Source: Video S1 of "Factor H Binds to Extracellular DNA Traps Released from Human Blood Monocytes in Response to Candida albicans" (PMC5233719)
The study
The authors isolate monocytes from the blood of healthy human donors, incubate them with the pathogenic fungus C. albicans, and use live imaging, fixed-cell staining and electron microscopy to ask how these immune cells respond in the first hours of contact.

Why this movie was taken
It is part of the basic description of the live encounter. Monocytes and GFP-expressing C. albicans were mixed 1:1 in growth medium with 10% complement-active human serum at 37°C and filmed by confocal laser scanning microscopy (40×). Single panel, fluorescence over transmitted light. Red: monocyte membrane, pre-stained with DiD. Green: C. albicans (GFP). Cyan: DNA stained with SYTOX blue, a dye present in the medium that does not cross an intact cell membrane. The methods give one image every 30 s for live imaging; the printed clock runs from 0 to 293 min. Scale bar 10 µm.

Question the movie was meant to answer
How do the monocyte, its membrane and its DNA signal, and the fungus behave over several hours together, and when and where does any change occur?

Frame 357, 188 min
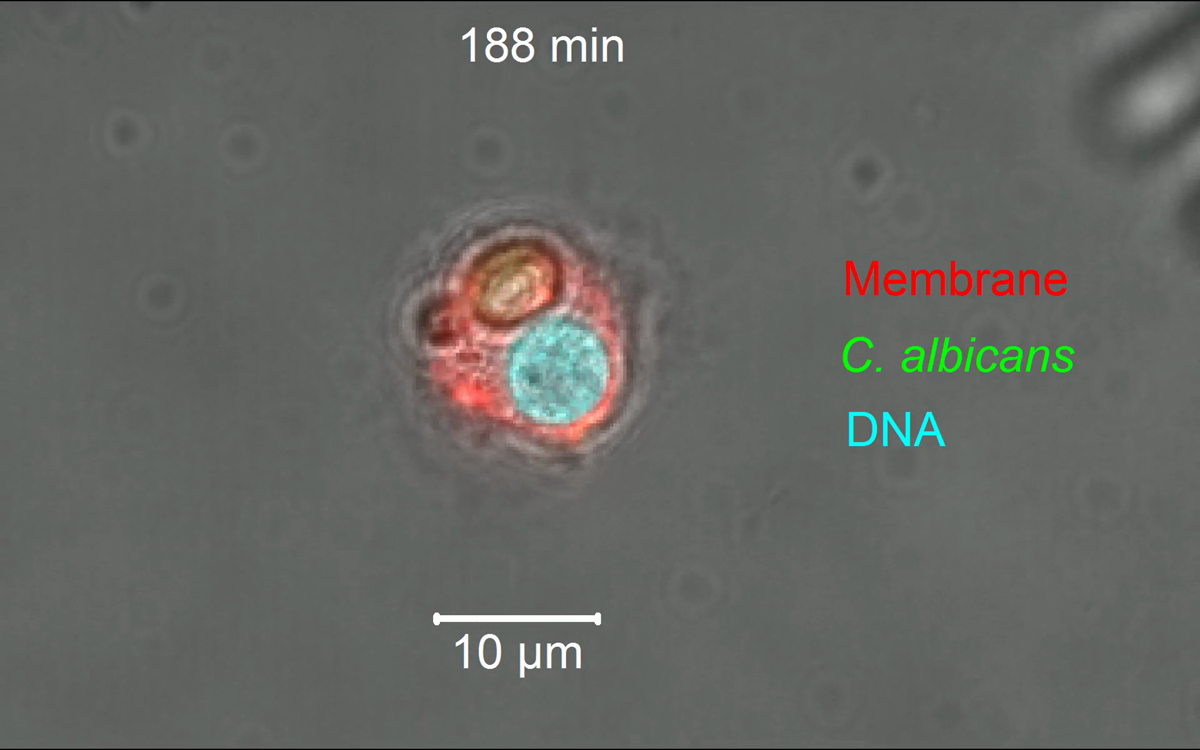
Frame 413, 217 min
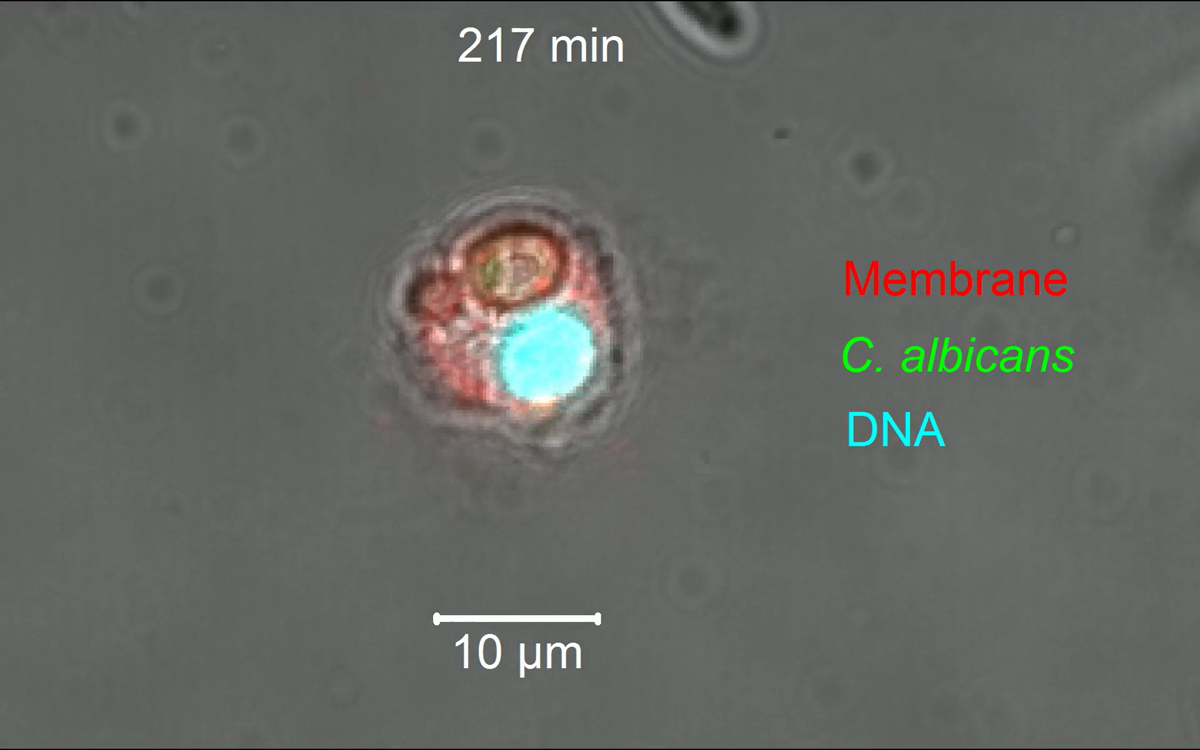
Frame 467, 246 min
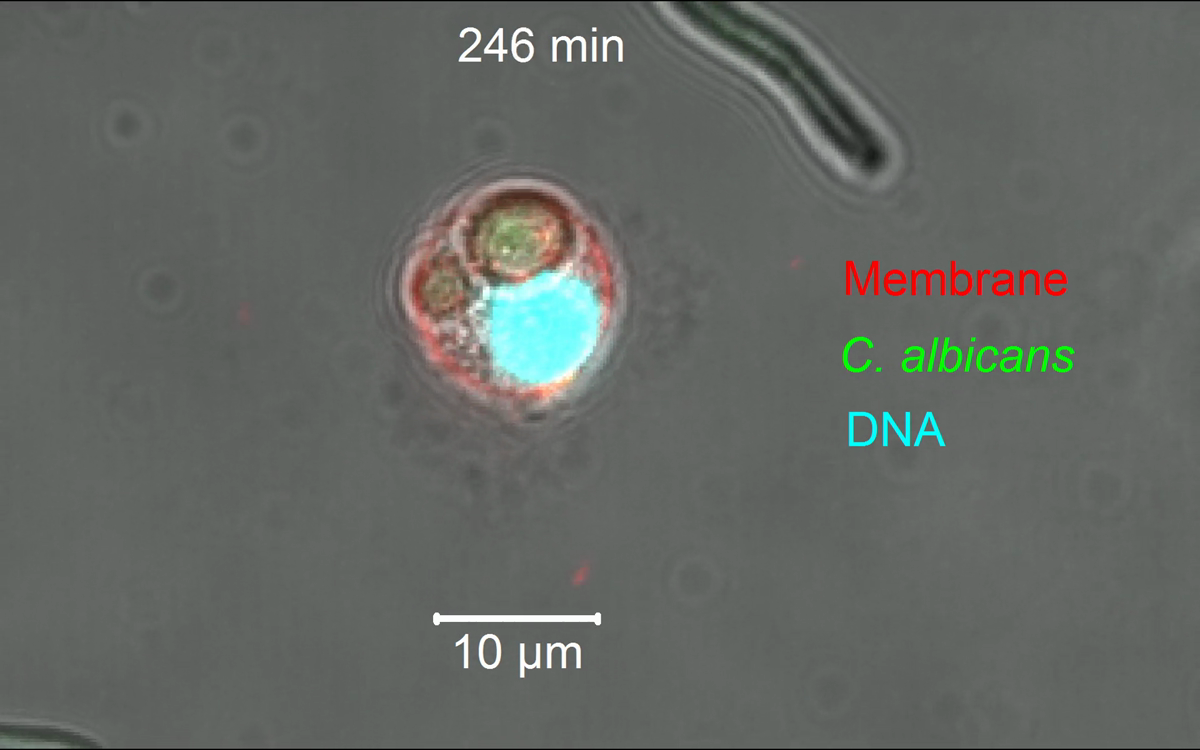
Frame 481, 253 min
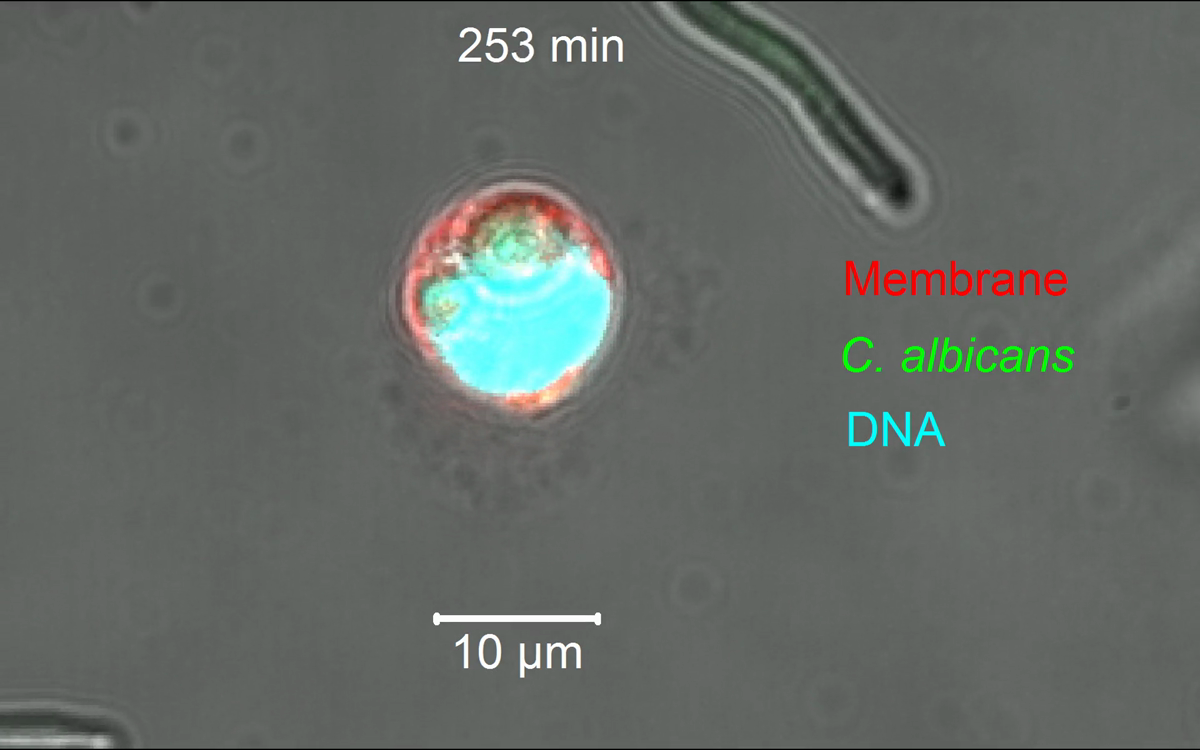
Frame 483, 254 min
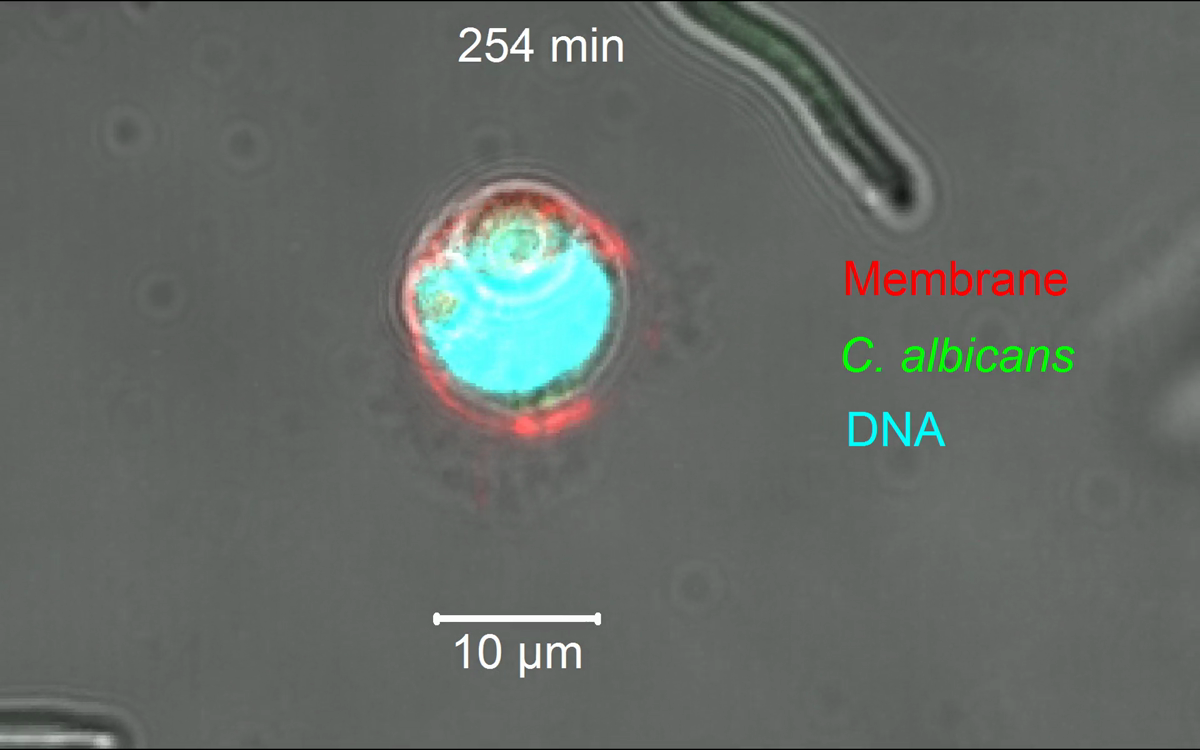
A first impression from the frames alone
The plasma membrane admits SYTOX about 85 min before DNA escapes. SYTOX labels the nucleus from about 170 min, yet the DNA stays within a sharp nuclear outline until about 247 min and leaves the cell only at 254-255 min. Barrier loss to a small dye and barrier loss to chromatin are therefore separate events in this cell. Pores or small lesions followed by a later mechanical failure would explain this; that mechanism is inference. In neutrophils the order is known to depend on the stimulus. Here nuclear rounding comes before dye entry and chromatin expansion comes long after it, a mixed order that fits neither simple scheme.

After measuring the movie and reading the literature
Dye enters monocyte long before DNA bursts out
In the one filmed human monocyte, which had swallowed Candida, a dye that intact cell membranes exclude reached the nucleus about 85 minutes before the cell burst and spilled its DNA, a sequence the authors themselves describe.

The mechanism offered for this finding, small pores followed by mechanical failure, is untested: no dextran, LDH, lamin marker or inhibitor was used, and no other movie exists. What can be checked is the order of events in 1 of 1 filmed cell, and that holds.

A human monocyte that has engulfed Candida takes up SYTOX blue, a dye intact membranes exclude, well before its DNA leaves. The signal in the tracked nucleus breaks upward at frames 319-323, 168-170 min on the clock. It rises gradually and saturates the display by about 211 min. Until then the stained section stays at 26-28 square micrometres; it drifts to 34 by about 243 min, partly perhaps glare. From about 245 min DNA spreads through the cytoplasm, reaching 78 square micrometres by frame 482 while the outline holds steady. The red and transmitted signal shows granular cytoplasm giving way to smooth material. At frames 483-484 the cell bulges, the right flank opens and DNA pours out. The delay is about 85 min by the clock, 81 min by the stated frame interval.

Several measurements cut against a tidy story. Nuclear rounding overlaps dye entry, the axis ratio being about 0.5 early, 0.83 at entry and 0.95 some 15 min later. The cell outline widens before and after dye entry with no step at it. DiD fades throughout, so it cannot show that the membrane is whole.

Confinement of DNA does not show that the membrane hole was small, because the nuclear boundary held the DNA. Better, still indirect, evidence is one other monocyte in Figure S3B: bright nuclear SYTOX at 120 min with almost no annexin V, which labels it at release by 153 min. Slow annexin accumulation would look the same. The apoptotic cell in Figure S3A also takes up dye long before release, so the delay is not special to traps.

The authors already report the order. They attribute faint nuclear staining to increased membrane permeability and dye influx, followed within two hours by decondensation and sudden release, citing this movie; Figure 1E shows it. They also note single cases that rupture at 20-40 min, so the delay should not be generalised. In neutrophils, permeabilisation before rupture is a named stage, swelling drives rupture, and NINJ1 work separates the two leaks. What remains is a number for one cell and a caution about the claim that annexin-negative cells remained alive.

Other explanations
(1) Gross membrane failure at 170 min, chromatin held back by the nuclear envelope: 0.15. For: DNA stays nuclear for most of the delay, so confinement says nothing about hole size. Against: slow ramp; sudden bulge only at 483-484; near-absent annexin in S3B. Not excluded; the dextran test is missing.
(2) Phototoxic leak: 0.1 as main cause. For: imaging every 30 s for hours, no unilluminated control. Against: fixed 4 h cultures also release DNA with Candida and not with LPS or glucan particles, but that does not test leak timing.
(3) Focus or display-threshold artefact in onset: 0.05. Against: refocus about 80 min earlier; sharp break in the tracked nucleus. Hidden faint dye before 168 min would lengthen the delay.
(4) Apoptosis with secondary necrosis: 0.05. Against: no blebbing or nuclear fragmentation seen; in S3A annexin precedes release by hours. For: S3A also shows faint nuclear dye hours before release, so dye-before-release is not specific to trap formation.
(5) Classical caspase-1 pyroptosis: the paper reports traps despite caspase-1 inhibition, data not shown. Other gasdermin routes or candidalysin stay open. Rivals of cause and of order overlap, so figures need not sum to 1.

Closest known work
NEAREST: PMC5233719 (opened, source): same cell, same order, same explanation. Left as new: only the measured delay, the overlap of rounding with dye entry, and the caution about 'alive'.
PMC10285529 Trapalyzer (opened): neutrophil staging; nuclei round, nuclear envelope ruptures, plasma membrane gradually becomes permeable at about that time, then ruptures. Same: permeabilisation is a stage before release. Differs: neutrophils; here dye precedes visible chromatin spill by about 75 min, but nuclear-envelope tears were not marked, so a different order is not established.
PMC6138659 (opened): PMA neutrophils; chromatin expansion starts at 56 min, is maximal at 82, rupture at 116; swelling drives rupture. Same late mechanics; dye entry not timed in the passages read.
PMC7502743 (opened): states that NETosis events, including with C. albicans, follow a fixed order; the full study PMC7132277 was not available.
PMC10657445 (opened): NINJ1 loss cuts LDH release but not SYTOX entry in secondary necrosis of mouse fibroblasts; shows the two leaks are separable.
PMC6904331 (opened), PMC11169614 (opened), PMC8732379 (opened): macrophage or monocyte traps; no single-cell delay in the passages read.

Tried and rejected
Automatic cyan segmentation dated onset too late (first area above 3,000 pixels near frame 345), so a tracked-core fit was used. Motion residuals in the cell fell before dye entry (about 13 at frames 194-229 to 7 at 278-313) and rose again afterwards (11-12 from frame 362), so they do not show the cell stopping at dye entry, and focus and cyan affect them. Post-frame-360 nuclear contours were discarded because cyan changes the measure. The ring at frame 483 may include a small focus shift. 'Rounding precedes dye entry' as a clean order was rejected.

